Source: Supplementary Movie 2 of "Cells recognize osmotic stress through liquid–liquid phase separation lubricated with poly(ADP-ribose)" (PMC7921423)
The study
The authors work on ASK3, a kinase already known from their earlier work to respond to osmotic stress in both directions and to regulate cell volume recovery. They use live imaging, computer simulation, biochemistry and a genome-wide siRNA screen to ask how the stress is recognised inside the cell.

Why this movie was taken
It is part of the basic description of where ASK3 is in the cell, filmed at the shortest interval available. Live human HEK293A cells stably express Venus-ASK3 (tetracycline-inducible), shown in greyscale; brightness reports the tagged protein. Single-channel confocal imaging of one field, 63x oil objective, with continuous autofocus, about 1 s between images, for about 35 min (clock printed in the frames). For the first 5 min the cells are in isoosmotic medium (about 300 mOsm); then mannitol-supplemented medium is added to reach 500 mOsm, labelled 'Hyperosmotic stress'. Scale bar 20 µm.

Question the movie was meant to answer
Does the distribution of ASK3 within the cell change after osmolality is raised, and if so how soon, where, and how does it behave over time?

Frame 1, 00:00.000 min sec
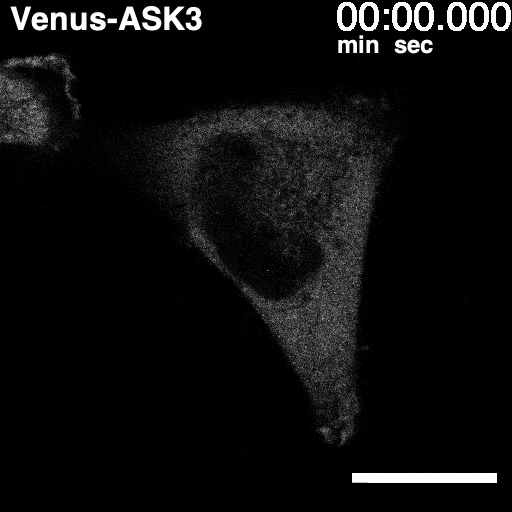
Two HEK293A cells are resting in isoosmotic medium, and their ASK3 is spread through the cytoplasm as a largely dispersed pool. In the fully visible cell, Venus-ASK3 gives a fine, even haze from the perinuclear region out into the tapering extensions, with no discrete bright bodies. The large dark area is most likely the nucleus, from which this big kinase is largely excluded. The dimmer, mottled zone beside it is probably cytoplasm crowded with organelles or lying over the nucleus. Slightly brighter patches at the lower tip and along the partly visible neighbour's edge probably reflect ruffled or folded cell margins rather than ASK3 assemblies.

ASK3 is a MAP kinase kinase kinase. Earlier work showed that hypoosmotic stress raises its activity and hyperosmotic stress lowers it, helping cells correct their volume. What tells it that osmolality has changed is unclear. Mannitol barely enters cells, so raising the medium from about 300 to 500 mOsm should draw water out within seconds to minutes, shrinking the cell and concentrating its proteins, ions and other macromolecules. The test is whether ASK3 then merely becomes denser everywhere or reorganises in particular places. This frame supplies the unstressed reference, in one thin optical section.

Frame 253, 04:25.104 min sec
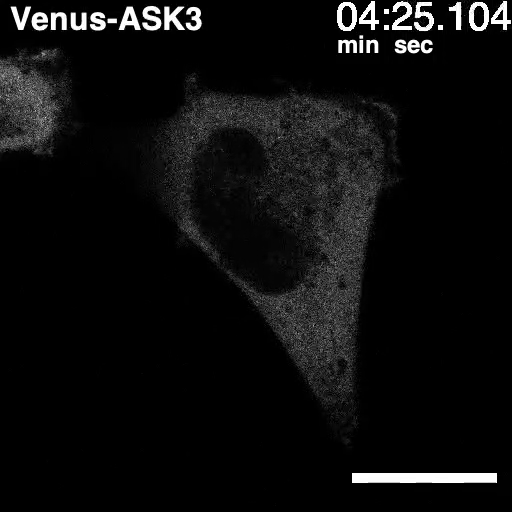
During more than four minutes in isoosmotic medium, ASK3 stays dispersed: Venus-ASK3 remains a fine cytoplasmic haze, still largely excluded from the nucleus, with no persistent bright bodies. Repeated illumination about once a second is therefore not enough to make ASK3 cluster here.

The cells themselves are far from static. The neighbour's bright rim folds inward, breaks up and fades by about 3:40, before its margin brightens again. The fully visible cell pushes out a narrow projection that is longest near 3:00 and then shortens, and by now it has a folded edge at its upper corner. This turnover supports the earlier reading of the edge patches as membrane ruffles, probably driven by actin assembly and retraction, with ASK3 carried in their cytoplasm.

A small round gap in the haze appears beside the lower part of the nucleus by about 1:55 and moves down toward the lower extension by 3:00, and others follow. They are probably vesicles or vacuoles that exclude ASK3, perhaps macropinosomes formed by ruffling, though no marker identifies them.

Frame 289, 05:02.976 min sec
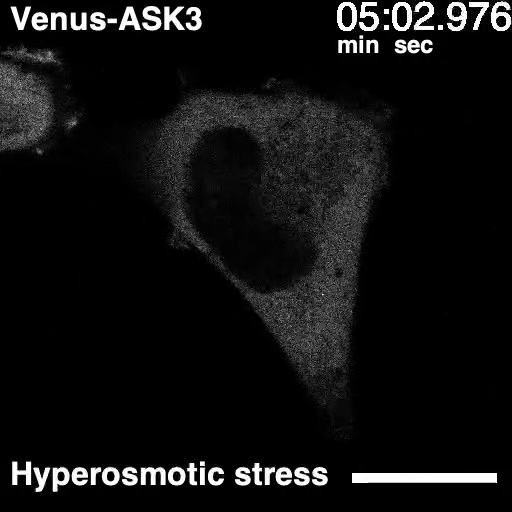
The cells have only just met the mannitol, and ASK3 has not yet reorganised: Venus-ASK3 is still a fine cytoplasmic haze, no denser overall and still largely kept out of the nucleus. One pinpoint of signal below the nucleus is new, but seen only once at noise-like size, it cannot be called an ASK3 cluster. The stress label appears within the last four seconds or so, so there has been little time for mixing, water loss and crowding of the cytoplasm.

Most of the visible change began earlier and so belongs to resting behaviour. The fully visible cell's folded upper corner fades from about 4:46 as its ruffle collapses, while a small protrusion grows beside the nucleus and the neighbour forms bright spots at its edge. The main cell's margin and tip now look slightly drawn in and the nuclear outline crisper. Early shrinkage is possible, but ordinary retraction or a small focus shift during medium addition would look similar.

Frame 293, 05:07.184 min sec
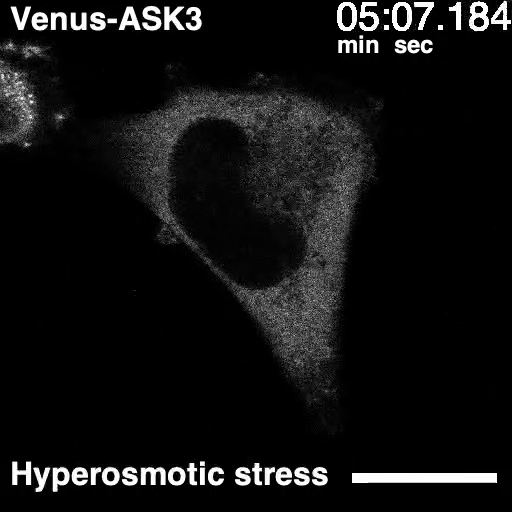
ASK3 has begun to cluster in the neighbouring cell: within about eight seconds of the stress label appearing, its fairly even cytoplasmic signal has become many small bright puncta, packed around a dimmer centre that is probably its nucleus. Such speed is far too fast for new synthesis and points to existing ASK3 molecules assembling, probably as water loss concentrates ASK3 and crowds the cytoplasm. Whether the puncta are liquid-like condensates, solid aggregates or protein on vesicles cannot yet be told.

The fully visible cell lags. Its ASK3 is about a quarter brighter and grainier but has no convincing puncta. Water loss should concentrate the protein in this way, though a different optical section could too. The earlier pinpoint has not persisted, as expected of noise. The neighbour was already brighter, so more ASK3 may bring it to a clustering threshold sooner, though uneven mannitol mixing could also explain the difference.

Both cells shifted together, and the nuclear outline and side extension changed as if the focal plane moved, so shrinkage cannot be judged here.

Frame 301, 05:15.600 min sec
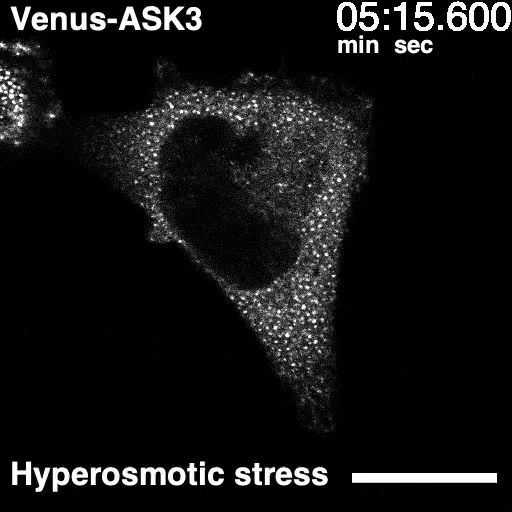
ASK3 in the fully visible cell has now followed its neighbour, condensing within about eight seconds from a haze into what look like hundreds of separate puncta. The first faint grains appear near 5:11 in the lower extension and along the upper margin, perhaps because these thinner regions lose water fastest. Four seconds later puncta fill most of the cytoplasm, while the nucleus stays clear and the organelle-rich zone beside it has fewer.

The haze between puncta has dimmed, which suggests that ASK3 already present is being drawn into them. Such abrupt, near-simultaneous appearance at many sites fits a concentration threshold being crossed, as in phase separation, better than gradual delivery to one organelle. Binding to many pre-existing vesicles remains possible.

In the neighbour, the puncta are larger, brighter and more distinct, so they are probably growing by capturing more ASK3 or by fusing, although no single fusion can be followed. Its lead was only seconds, and higher expression or earlier mannitol arrival could still explain it.

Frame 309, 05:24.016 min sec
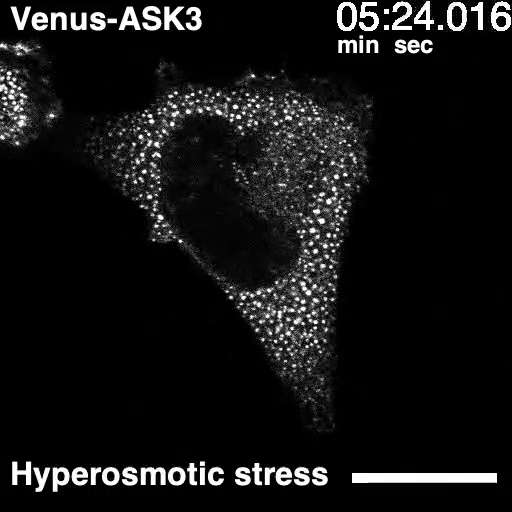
ASK3 is moving from forming clusters to filling them: in the fully visible cell the puncta are brighter and sharper than eight seconds ago and at least as numerous, while the haze between them is darker. This fits clusters drawing in remaining dispersed ASK3 while new ones still appear; widespread fusion would have lowered their number. No individual merger can be followed, and a brief focus shift around 5:19 prevents tracing the same puncta throughout.

Clustering has also spread into the outer part of the side extension, which was mostly haze eight seconds ago, but the far lower tip still holds only faint grains. That weakens my earlier suggestion that thin regions cluster first because they lose water fastest.

The zone beside the nucleus keeps its fine haze and small puncta, perhaps because packed organelles or thin cytoplasm over the nucleus limit growth. The nucleus remains almost free of ASK3. Cell outlines barely change, so this single plane cannot reveal how much volume was lost.

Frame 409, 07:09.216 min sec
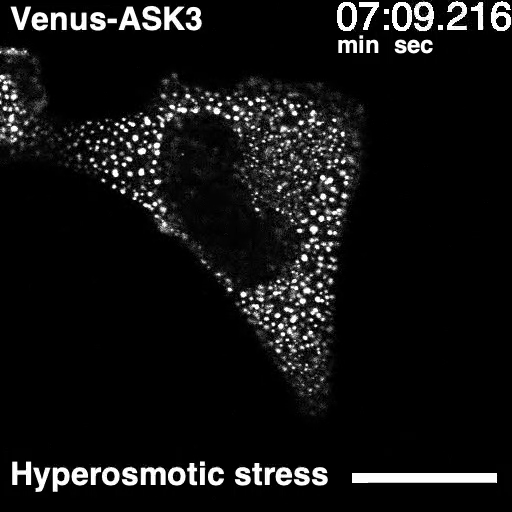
ASK3 clusters have moved from rapid formation into slower coarsening, and fusion can now be seen. In the lower extension, a row of touching clusters about 2 µm long near 5:45 shortens into one oval by about 6:40 and is nearly round by 6:55. Over about 105 seconds the puncta there and along the right margin become about a tenth to a fifth fewer, while the haze between them darkens further. A typical one measures about 0.7 µm across, though blur inflates small bright objects. Rounding within about a minute suggests droplets that flow, though slowly; ASK3 exchange between clusters may also contribute.

The zone beside the nucleus has caught up in part: its haze resolves into distinct small puncta, mostly by about 6:00. My earlier idea that this region limits growth should be softened, since clustering there is slower rather than blocked, perhaps because organelles restrict droplet encounters.

Puncta now fill the side extension almost to the neighbour, while the lower tip and right margin draw in slightly. Water loss could reshape the cell this way, but the blurrier nuclear edge suggests the optical section has also shifted. The nucleus still lacks bright puncta.

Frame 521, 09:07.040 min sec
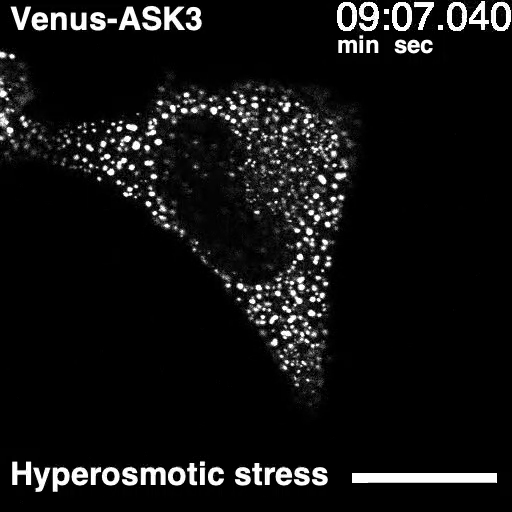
ASK3 is still coarsening into fewer clusters by slow fusion, four minutes into the stress. In the side extension, puncta become sparser, and near the nucleus a touching pair draws into one nearly round body between about 8:12 and 8:40. A larger doublet near the right margin takes longer: its notch fills within the first minute, and it shortens from about 2.1 to 1.5 µm but is still oval. The larger body relaxing more slowly fits viscous droplets, though ASK3 exchange between separate droplets could contribute too.

Beside the nucleus, more of the remaining haze resolves into distinct puncta, supporting delayed rather than blocked growth. Faint, mostly blurred spots now also lie over the nucleus. They are probably cytoplasmic clusters above or below it entering the optical section, although a few nuclear clusters cannot be excluded.

The neighbour's edge and the main cell's right margin draw in slightly, consistent with shrinkage or ordinary retraction. The haze between clusters dims a little further, so ASK3 shows no sign of redispersing yet.

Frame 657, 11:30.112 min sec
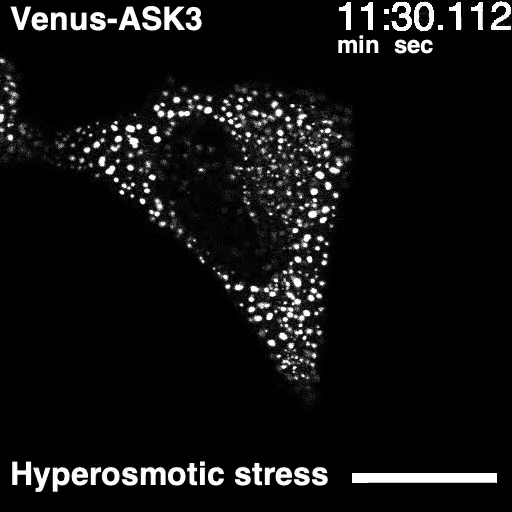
ASK3 remains condensed after about six and a half minutes of stress, and its clusters are still fusing slowly. The doublet near the right margin that was still oval in my last note has become nearly round by about 10:00. Below it, two separate clusters touch near 9:35 and are one smooth oval by about 10:00. Beside the nucleus, the crowded fine grains give way to fewer, better separated puncta, continuing the delayed growth there. The lower tip, previously mostly faint grains, now also holds more distinct puncta.

Contact does not always end this way. Clusters along the upper nuclear edge line up in a touching row by about 10:18 and have still not rounded into one body more than a minute later, so they may be merely adjacent.

One sharp spot over the nucleus stays in nearly the same place throughout, among blurred ones. It could be cytoplasm in a nuclear fold or a rare nuclear cluster.

The upper right margin and the neighbour's edge retreat a little further, probably through continued shrinkage or retraction, with no sign of volume recovery in this plane.

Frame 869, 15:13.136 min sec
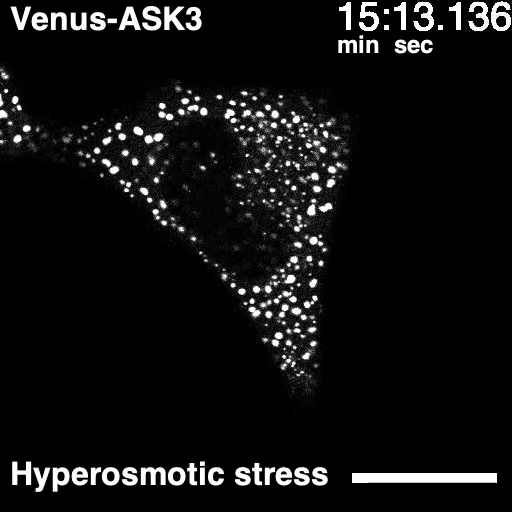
About ten minutes into the stress, ASK3 is still condensed and coarsening slowly. The side extension now holds fewer, better separated large clusters, and the fine puncta beside the nucleus thin out as larger ones stand apart there. A weak haze persists between clusters, so some ASK3 probably stays dispersed and could pass from small clusters to large ones; merging and movement out of the plane would also lower the count.

The touching row along the upper nuclear edge has become a few separate, rounded bodies, so some contacts there were probably temporary or ended in merging. In contrast, lumpy, touching clusters at the right margin, present by 14:35, have not rounded up by now, which again suggests slow relaxation or simple adhesion.

In the narrow cytoplasm along the lower nuclear flank, clusters form nearly a single file, probably confined between nucleus and plasma membrane. A second sharp spot over the nucleus makes overlying cytoplasm likelier, though not certain.

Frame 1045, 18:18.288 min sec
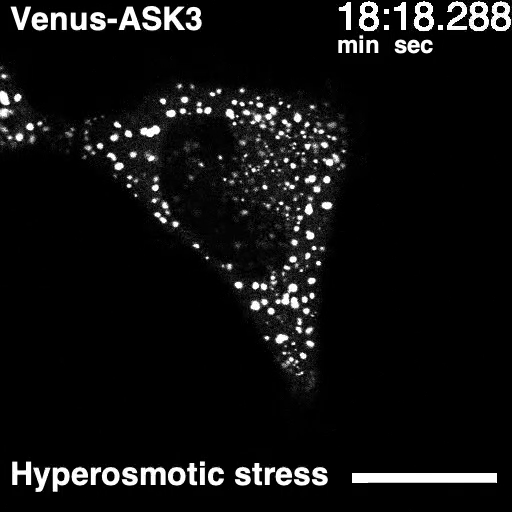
Thirteen minutes into the stress, ASK3 stays condensed and is still coarsening slowly. Clusters become sparser in the side extension and lower extension, and the near single file along the lower nuclear flank thins to a few well-spaced bodies. Merging or ASK3 transfer between clusters would explain this, though some clusters probably also drift out of the plane. In the side extension the haze between clusters has stopped dimming and is about a fifth brighter, a first hint that some ASK3 is returning to the dispersed pool.

One lumpy pair at the right margin, which I noted had not rounded up, fills its notch within about half a minute, by 15:40, and is then a compact oval for the rest of the interval. This favours viscous fusion there over simple adhesion, although overlap or rotation of two clusters could look similar. In the side extension, by contrast, large clusters beside the nucleus come together, shift their arrangement and end as a lumpy row, so contact does not quickly lead to rounding.

The zone beside the nucleus keeps smaller puncta, so its growth still lags. Cell outlines barely change, giving no visible evidence of volume recovery.

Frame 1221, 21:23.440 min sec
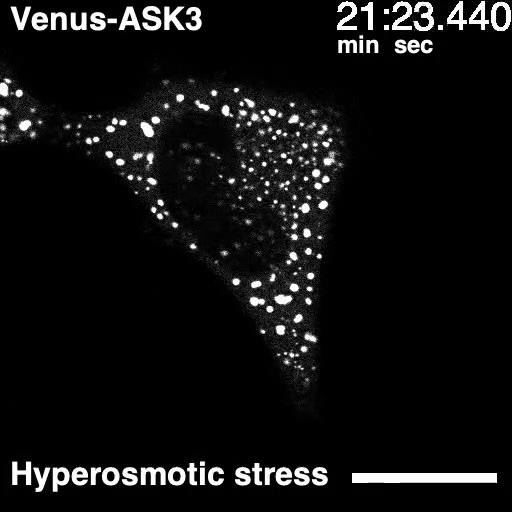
ASK3 clusters keep merging as slow, viscous bodies, while part of their ASK3 appears to return to the cytoplasm. The lumpy row beside the nucleus in the side extension fills in its notches to become a smooth rod by about 19:20, turns, and shortens slightly into a thick oval about 2.6 µm long. My last note saw only lack of rounding there; its continued relaxation now supports fusion over simple adhesion. Taking minutes suggests a thick, gel-like or ageing condensate, since simple liquid droplets this small would be expected to round up within seconds.

Below the nucleus, touching clusters pull into a compact body by about 20:20, then form an elongated one, probably by meeting another neighbour, though overlap is possible.

Beside the nucleus, fine puncta give way to fewer, better separated ones, so delayed coarsening continues. In the cluster-poor parts of the side extension the haze is about 30% brighter than three minutes ago, and the share of the cell section filled by bright clusters has begun to fall. Together these point to slight redispersal after sixteen minutes of stress, although focal drift may contribute, as it may to the loss of puncta at the lower tip.

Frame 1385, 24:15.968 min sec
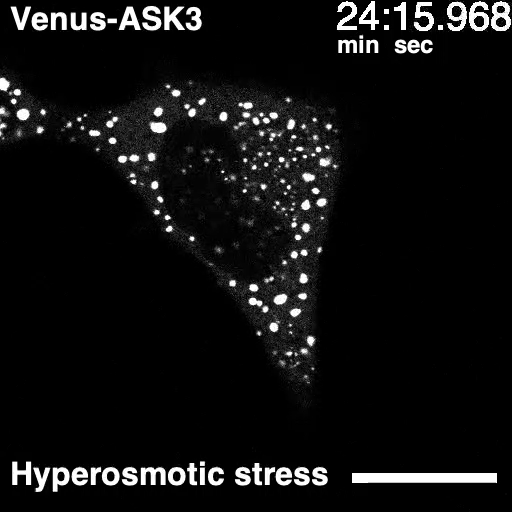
ASK3 clusters keep merging and rounding slowly about nineteen minutes into the stress, while the dispersed pool grows again. Beside the nucleus in the side extension, a lumpy body becomes nearly round by about 22:50, and the elongated body below the nucleus shortens into a plump oval by about 23:45. My last note left overlap open for that body; its shortening into one smooth form now favours fusion.

Relaxation is uneven. The large oval in the side extension turns but stays oval for the whole interval, perhaps because it has stiffened, is squeezed by its surroundings or keeps taking in small clusters. A round neighbour comes up against it by about 23:45 without merging. Above the nucleus, two members of a touching row of three draw into one oval by about 22:30 and then a compact body, while the small third one stays apart.

Fine puncta beside the nucleus keep thinning out. The haze brightens in the side extension and along the upper margin while bright clusters fill less of the section, so some ASK3 is probably leaving clusters for the cytoplasm. The nucleus stays as dark as before, which argues against a general brightness change. The lower tip draws in slightly, with no visible volume recovery.

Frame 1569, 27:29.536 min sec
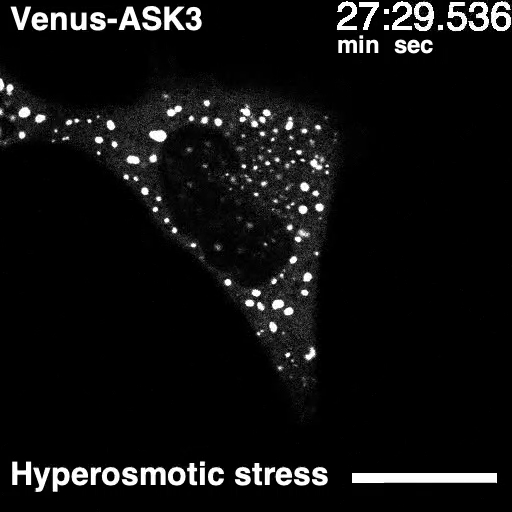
ASK3 clusters are still meeting and fusing slowly about 22 minutes into the stress, even as more ASK3 disperses. In the side extension, two separate clusters come into contact by about 24:50 and remain a notched pair for a minute or more. They end as one smooth oval, a clear merger from approach to oval that again suggests viscous material. An oval body near the right margin also becomes nearly round.

Contact still does not guarantee fusion: the round cluster that came up against the large oval beside the nucleus later moves away, so they had probably only touched. The large oval itself briefly becomes lumpy and then smooths, perhaps by absorbing a small cluster, but remains elongated. Near the lower tip, smaller bodies gather into an irregular clump that has not relaxed.

The haze between clusters rises by about a fifth in the side extension and by roughly 40% along the upper margin, while bright clusters become fewer and fill less of the section. Some of the loss beside the nucleus may be a focus shift, but fusion alone would not brighten the haze, so ASK3 is probably redispersing in part. Faint wisps above the upper margin from about 26:26 may be renewed ruffling.

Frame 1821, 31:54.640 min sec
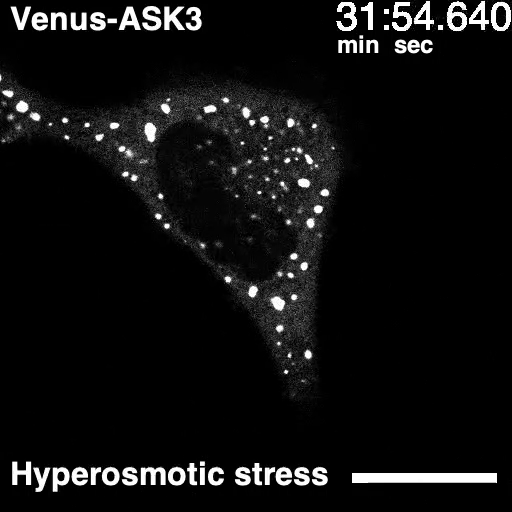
ASK3 clusters are still fusing about 27 minutes into the stress, but they are also shrinking as the dispersed pool recovers. Below the nucleus, two neighbouring clusters join into a notched body by 28:11, lengthen, then take in another at about 31:08, leaving one irregular mass. Beside it, a touching pair becomes a single oval between 30:26 and now.

The large oval in the side extension swings round, and a small cluster approaches from below, touches by 30:26 and joins it over the next minute or so, leaving a body still about 3 µm long. This supports the idea that repeated uptake helps keep it elongated. The irregular clump near the lower tip, unrelaxed in my last note, is now compact, so the material still flows, only slowly.

Most isolated clusters that touch no neighbour lose area, typically about 15% in four minutes, while the haze keeps brightening, most clearly along the upper margin. Clusters that shrink without merging, beside a growing haze, are best explained by partial dissolution, perhaps as the cell relieves its crowding; one side-extension cluster blurs as if leaving the plane, so not every loss is dissolution. The lower tip draws in further.

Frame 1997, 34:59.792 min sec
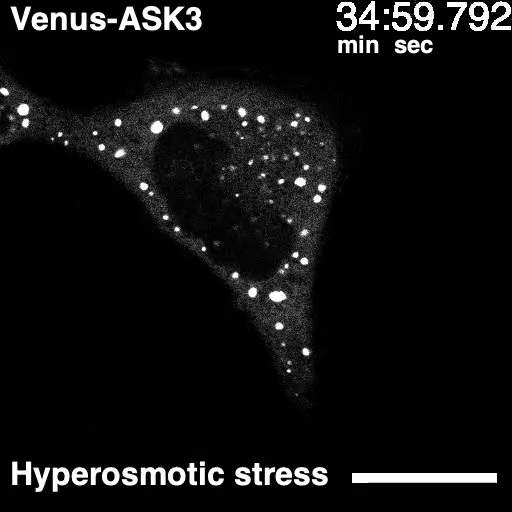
ASK3 clusters are still flowing into one another as the movie ends, thirty minutes into the stress, while the dispersed pool has clearly recovered. In the side extension, two neighbours merge into one round body by 32:57, and another pair is side by side at 33:56, joined at 34:30 and a single irregular oval now, though one member looked blurred and may partly overlap. Below the nucleus, the irregular mass probably absorbs a small cluster by 32:57, then relaxes into a plump oval over two minutes.

The large side-extension oval finally becomes nearly round, so my suggestion that it had stiffened now looks unlikely, although a turn toward the viewer could contribute. Two clusters on the lower nuclear flank nearly touch at 34:30 and then part, so approach alone does not ensure fusion.

ASK3 is now in two pools: a few dozen bright clusters, and a cytoplasmic haze roughly twice as bright in the side extension as at its lowest and still rising along the upper margin. Overall it clusters within seconds, coarsens over minutes and then partly redisperses although the medium stays hyperosmotic, probably as the cell adjusts. Wisps above the upper margin suggest renewed ruffling. Whether clustering controls its kinase activity cannot be read here.

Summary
ASK3 changes from a dispersed cytoplasmic kinase into condensed bodies, probably as mannitol draws water from the cell, and later partly returns. For five minutes in isoosmotic medium, Venus-ASK3 stays a fine haze largely excluded from the nucleus, while the cell margins ruffle. The neighbouring cell has puncta by 05:07, within about eight seconds of the stress label, and the fully visible cell has hundreds by 05:15. The haze then dims, so existing ASK3 is probably being recruited. This fits phase separation at a concentration or crowding threshold, though water loss was not measured.

The clusters first brighten without becoming fewer. From about 05:45 touching clusters fuse and round up over half a minute to a few minutes, behaving like viscous condensates; ASK3 exchange may contribute. Bright clusters in the main cell's section fall from about 270 near 09:00 to about 60 at the end, while their typical width rises only from about 0.7 to 0.85 µm. The haze is lowest between about 11:30 and 15:00, then roughly doubles in the side extension. Clusters remain after thirty minutes, but part of the ASK3 has redispersed.

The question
Yes: ASK3's distribution changes, and the movie answers how soon and where clearly for these two cells. The 00:00 and 04:25 frames show dispersed ASK3, 05:07 the first clusters in the neighbour, and 05:15 clusters through most of the main cell's cytoplasm, with the nucleus largely clear. Later behaviour has two parts: fusion from 05:45 onward, and partial redispersal from about 18:18 to 34:59.

The movie only partly explains the mechanism. The main cell's outline in this plane shrinks by about a sixth between 07:09 and 18:18 and then holds, but one plane with focus shifts cannot give cell volume or total cluster number. Without a mannitol-free addition control, osmolality is the likely rather than proven cause. Return to isoosmotic medium and kinase activity were not tested.

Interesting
The dispersed ASK3 pool recovers while the medium stays hyperosmotic, seen by comparing 15:13 with 34:59. Isolated clusters shrink without fusing, the nucleus stays dark, and total signal in the section barely changes after 21:23 (though the brightest clusters are saturated), so partial dissolution explains it better than new synthesis or display scaling. The haze around ASK3-tdTomato clusters in another cell of this study (Supplementary Movie 4) also falls and partly recovers. In a neuroblastoma line, crowding rose within seconds of hyperosmotic shock and then eased under continued stress (PMC10363123). I am fairly confident of the redispersal, less so of its cause. Three-dimensional imaging with volume and crowding sensors would test it.

ASK3 clusters fuse over tens of seconds to minutes, and some touch and part without fusing. The material may be viscous or have a surface that resists merging. I am fairly confident of slow fusion, less so of its cause. Photobleaching recovery within single clusters, early and late, and fusion timing by size would test ageing.

The zone beside the nucleus forms clusters late and keeps them small. Packed organelles may restrict encounters, or the cytoplasm there may be a thin layer over the nucleus. The delay is clear in this cell, its cause a guess. Organelle and nuclear markers with volumetric tracking, in many cells, would decide.

